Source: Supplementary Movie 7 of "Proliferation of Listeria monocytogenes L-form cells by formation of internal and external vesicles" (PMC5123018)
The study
The authors use live imaging, micromanipulation and photobleaching to study how a stable L-form (cell wall-deficient) derivative of L. monocytogenes EGDe multiplies, and what the thin strands seen between cells are.

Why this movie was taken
It is one of the fluorescence loss in photobleaching (FLIP) experiments. The L-forms, from 1-day-old culture, constitutively express cytoplasmic GFP. Bleaching used a 488 nm laser at 80-100% power for 2-10 cycles; when bleaching occurs in this movie is not stated. Left panel: GFP fluorescence (green). Right panel: the same field in DIC (differential interference contrast), used to check that the focal plane stays constant. Arrows mark a "bleached cell" (green), a "connected cell" (purple), joined to it via two small L-form bodies, and a "control cell" (orange). 37 frames; the printed clock runs from 0 to 46 s, about 1.3 s per frame if evenly spaced. Scale bar 2 µm.

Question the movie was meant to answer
When one cell is bleached, what happens over time to the GFP signal in each of the three marked cells?

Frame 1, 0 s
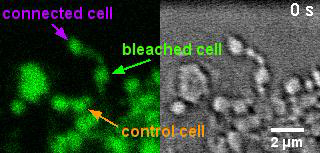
These L-forms are Listeria that live without a cell wall, so each is cytoplasm bounded by a soft membrane. With no wall to impose a rod shape, they vary widely: a body roughly 2 µm across lies near others well under 1 µm. In other L-forms, proliferation does not need the usual division machinery; excess membrane drives blebbing, tubulation and vesiculation (PMC4244569), and strands of cytoplasm can join neighbouring cells (PMC5390494).

The experiment asks whether such a strand is an open cytoplasmic channel or only a membrane tether between sealed compartments. Cytoplasmic GFP is soluble and, in E. coli, diffuses at 3 to 14 µm²/s (PMC3182251), so it should cross a few micrometres within seconds unless narrow necks slow it. Bleaching destroys most of the fluorescence for good, although some GFP can enter a dark state that reverses within seconds (PMC4169462). An open channel should let the connected cell lose signal as its bright GFP exchanges with bleached GFP. The control cell lies about as far from the target, roughly 2 µm, and so tests for stray bleaching.

At 0 s all three marked cells fluoresce, so the target shows no obvious bleaching yet. Dimmer GFP runs through the two small bodies, which DIC shows as a beaded chain, so they probably contain cytoplasm, their dimness perhaps reflecting small volume. Continuous-looking signal does not prove open necks, because blur could hide a membrane partition.

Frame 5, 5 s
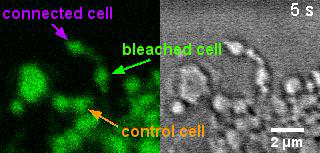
The three marked cells keep most of their GFP over these 5 s: the target, the connected cell and the control cell each slip by roughly a tenth, together and with the unmarked L-forms around them. No targeted bleach is evident yet, so this stretch works as a baseline. A small loss shared by every cell probably comes from the imaging light, which can push some GFP into a dark state as well as destroy it. It says nothing yet about an open channel, because GFP swapping between two equally unbleached cells would leave both signals unchanged.

The chain itself flexes slightly. The connected cell looks rounder or more drawn out from moment to moment, and the small bodies shift with it, yet DIC shows the beads still joined end to end. That fits soft, wall-less bodies jostled by thermal motion or slight fluid flow while held by a physical link, though such a link could be either a hollow neck or a sealed membrane tether. Some of the apparent shape change may be tilting of the cell.

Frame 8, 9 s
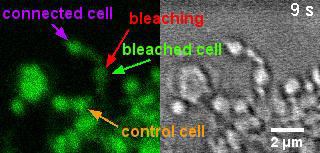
The target L-form abruptly loses nearly half of its GFP fluorescence between 7 and 9 s, as the bleaching label appears. Its body is still present in DIC, with no obvious change in size or focus, so the loss is better explained by the laser destroying the fluorophore than by lysis, leakage or drift out of focus. The small body on its far side was already dim and loses only a little, so there is no clear sign that the beam caught it or that it drains at once into the target.

The connected cell and the dim strand between it and the target still hold GFP, with no drop clearly beyond flicker, and the control cell is unchanged, which argues against substantial stray bleaching there and against the beam having hit the strand. The persistence of signal in the connected cell does not yet mean a sealed link: narrow necks would probably slow exchange to seconds or longer. The target's residual glow could be incomplete bleaching or GFP already arriving from the chain. An open channel predicts that the connected cell will now fade while the control stays bright.

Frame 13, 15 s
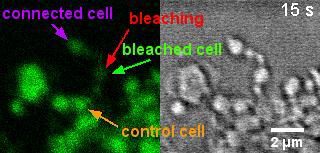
The connected L-form is now losing GFP although the laser is aimed at its neighbour. Its signal falls by about a third from 9 to 15 s, starting some 2 s after the target's first drop; the strand's two small bodies fall to about half of their starting signal, and the target dims further, to about a third, while the bleaching label stays on. The control cell, about as far from the target, keeps its signal, so general photobleaching or scattered laser light explains this poorly. DIC still shows the connected cell and beads in focus and joined, arguing against lysis or focal drift.

The simplest explanation is an open cytoplasmic channel: bright GFP diffuses through the small bodies into the target, where it is destroyed, while bleached GFP diffuses back. The connected cell fades over seconds and stays brighter than the target, so narrow necks between beads probably limit the exchange; unobstructed GFP would be expected to even out over this distance in about a second. Some direct bleaching of the strand beside the target remains possible.

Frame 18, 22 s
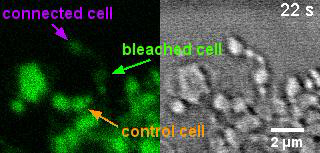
The connected L-form keeps losing GFP while its neighbour is bleached, dropping by 22 s to about 40% of its starting signal, still well above background, whereas the control cell holds its signal. DIC still shows the connected cell and the beaded chain in place and joined, so the cell has probably lost fluorescence rather than cytoplasm. A target that acts as a sink as long as the laser runs would do this, draining the connected cell's bright GFP through the narrow necks. The connected cell's fade over more than 10 s, with a time constant near 15 s, is far slower than the target's first drop within about 2 s, which strengthens the case for restricted exchange rather than direct bleaching.

The bleaching label disappears between 20 and 22 s, and the target at once brightens, from about a fifth to nearly a third of its starting signal. Unbleached GFP may still be arriving without being destroyed, but so quick a step could also be GFP returning from a reversible dark state. The small body beyond the target is now brighter than the target and close to its own starting level, so it has not drained with its neighbour. If the channel is open, the connected cell and target should now settle toward a similar low level, without full recovery.

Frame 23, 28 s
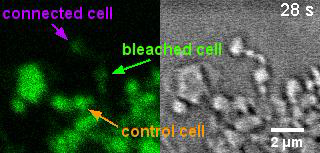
The connected L-form and its target converge on a similar GFP level, about a third of where each began, as expected of compartments sharing a cytoplasm after their common pool has been depleted. From 22 to 28 s, with no bleaching label, the connected cell slips a little further while the target creeps up, each step close to flicker but in opposite directions. The connected cell's steep loss has therefore largely stopped along with the laser, which argues against a leak or damage from the imaging light and for the target having acted as the sink. The control cell stays bright.

The target's rise after the laser stopped has lasted, so it was more than one frame's noise. GFP still flowing from the connected cell through the beads would raise the target and lower the connected cell, as seen here, although some GFP returning from a dark state may add to the target's gain. Making new fluorescent GFP generally takes minutes and is too slow to contribute much. The small body beyond the target stays at least as bright as the target. DIC shows the beads flexing but still joined, so detachment does not explain the levelling off.

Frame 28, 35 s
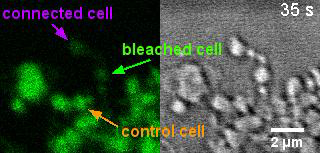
The connected cell and its target stay at the same GFP level, about a third of their starting signal, from 28 to 35 s, with no change beyond flicker. The remaining loss has now outlasted the laser by about as long as the bleaching ran, so most of it appears lasting rather than a brief, reversible dark state of GFP.

The lack of further recovery also suggests where the shared cytoplasm ends. Many bright L-forms, including the control cell, lie within a few micrometres, yet no GFP visibly refills the chain. An open link as permeable as the one that drained the connected cell should have brought back some signal by now. The connected cell, the two beads and the target therefore probably form their own cytoplasmic compartment, bounded by intact membrane, and closeness alone does not let GFP pass between L-forms. A much narrower link could still go undetected.

DIC shows the beads still flexing slightly and holding together, with no sign of fission or lysis.

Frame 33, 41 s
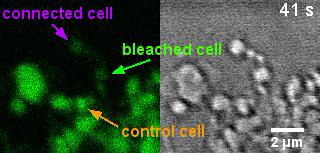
The connected L-form and its bleached partner remain depleted of GFP from 35 to 41 s, at about a third of their starting signal and with no change beyond flicker, while the control cell stays bright. The plateau has now lasted about as long as the connected cell took to fade, so an equally open link to an unbleached neighbour would probably have shown some refilling by now. That supports a closed compartment, though it adds no new test of exchange within it.

The soft bodies keep moving. In DIC the connected cell changes from teardrop to nearly round at about 36 s without losing signal, either relaxing or turning its point out of view, so a change of outline does not reproduce its earlier fading. The small body beyond the target shifts between rounder and more elongated outlines but stays beside it, probably by tilting or flexing on a membrane link. Its GFP now roughly matches the target's, but it began less than half as bright and has lost far less of its own signal. It therefore gives no good evidence of sharing the target's cytoplasm, and its slight dimming here may be tilt.

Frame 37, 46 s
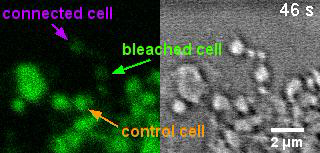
The connected L-form and its target remain at a similar low GFP level through 46 s, and the control cell stays bright, so the plateau has lasted about 18 s without visible refilling from other L-forms.

The chain still flexes: the bead nearest the target swings so that it sits more directly over it, and their centres move from about 1.0 to 1.2 µm apart, with a clearer gap between them in DIC. The two keep their places near each other, so a thin membrane neck too fine to resolve probably spans the gap, although a late break cannot be excluded. Either way, it comes long after the GFP loss. The small body beyond the target nearly vanishes from DIC at 44 s and returns, its GFP dipping and returning with it, probably by tilting out of focus.

Overall, the target lost GFP abruptly, the connected cell lost it gradually while the laser ran, the target regained a little once the laser stopped until the two matched, and the control kept most of its signal. This supports cytoplasm shared through narrow necks, as expected if the L-forms grew into a chain without completing separation. One chain cannot show how common this is.

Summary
These L-forms are membrane-bound cytoplasm with no wall, and some stay linked in beaded chains. From 0 to about 7 s, all cells lose roughly a tenth of their GFP signal together, a small effect probably of the imaging light. Between 7 and 9 s the target loses nearly half of its fluorescence while its body persists in DIC, as expected when the laser destroys GFP inside an intact cell. From 9 to about 22 s, almost all of it with the bleaching label on, the connected cell fades gradually to about 40% of its start, and the small bodies between them fade too. Soluble GFP probably diffuses through narrow necks into the target, is destroyed there, and is replaced by bleached GFP. Once the laser stops, the target brightens from about a fifth to about a third of its start while the connected cell slips a little further. The two match by about 28 s and stay level to 46 s, with no visible refilling from bright neighbours. The control cell stays bright throughout. The connected cell, beads and target therefore behave as one cytoplasmic compartment, separate from nearby L-forms, and the chain flexes without visible lysis.

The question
The bleached cell drops abruptly between 7 and 9 s, reaches about 20% of its starting signal by 20 s, then partly recovers to about 35% and holds. The connected cell is still bright at 10 s, at about 60% by 15 s and 40% by 22 s, then stays at about 35% through 46 s. The control cell keeps about 90% of its signal. The movie answers this clearly: the 0, 9, 20, 28 and 46 s frames show all three courses. It supports cytoplasmic continuity through the two small bodies, which were still bright just after the first bleach. It only partly excludes direct bleaching of the strand beside the target, and gives neither neck widths nor how common such links are.

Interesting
First, the connected cell drains with a time constant near 15 s, although free GFP, diffusing at 3 to 14 µm²/s in E. coli (PMC3182251), should cross this distance in about a second. Narrow necks probably limit exchange (moderately sure). Fitting the decay to a diffusion model, with neck widths from electron microscopy, would test this.

Second, the target brightens once the laser stops, most of it within one frame and the rest over several seconds. Bright GFP arriving from the chain would explain the slower part, but GFP can also return from a reversible dark state within seconds (PMC4169462), which suits the fast step (moderately sure of both). Bleaching an isolated L-form in the same way would show how much recovers without a neighbour.

Third, the small body beyond the target keeps most of its GFP and becomes the brighter of the two when the target is darkest. A membrane partition or a much tighter neck may separate it from the target, although tilting makes its signal uneven (low confidence). Bleaching that body alone would show whether the target refills it.

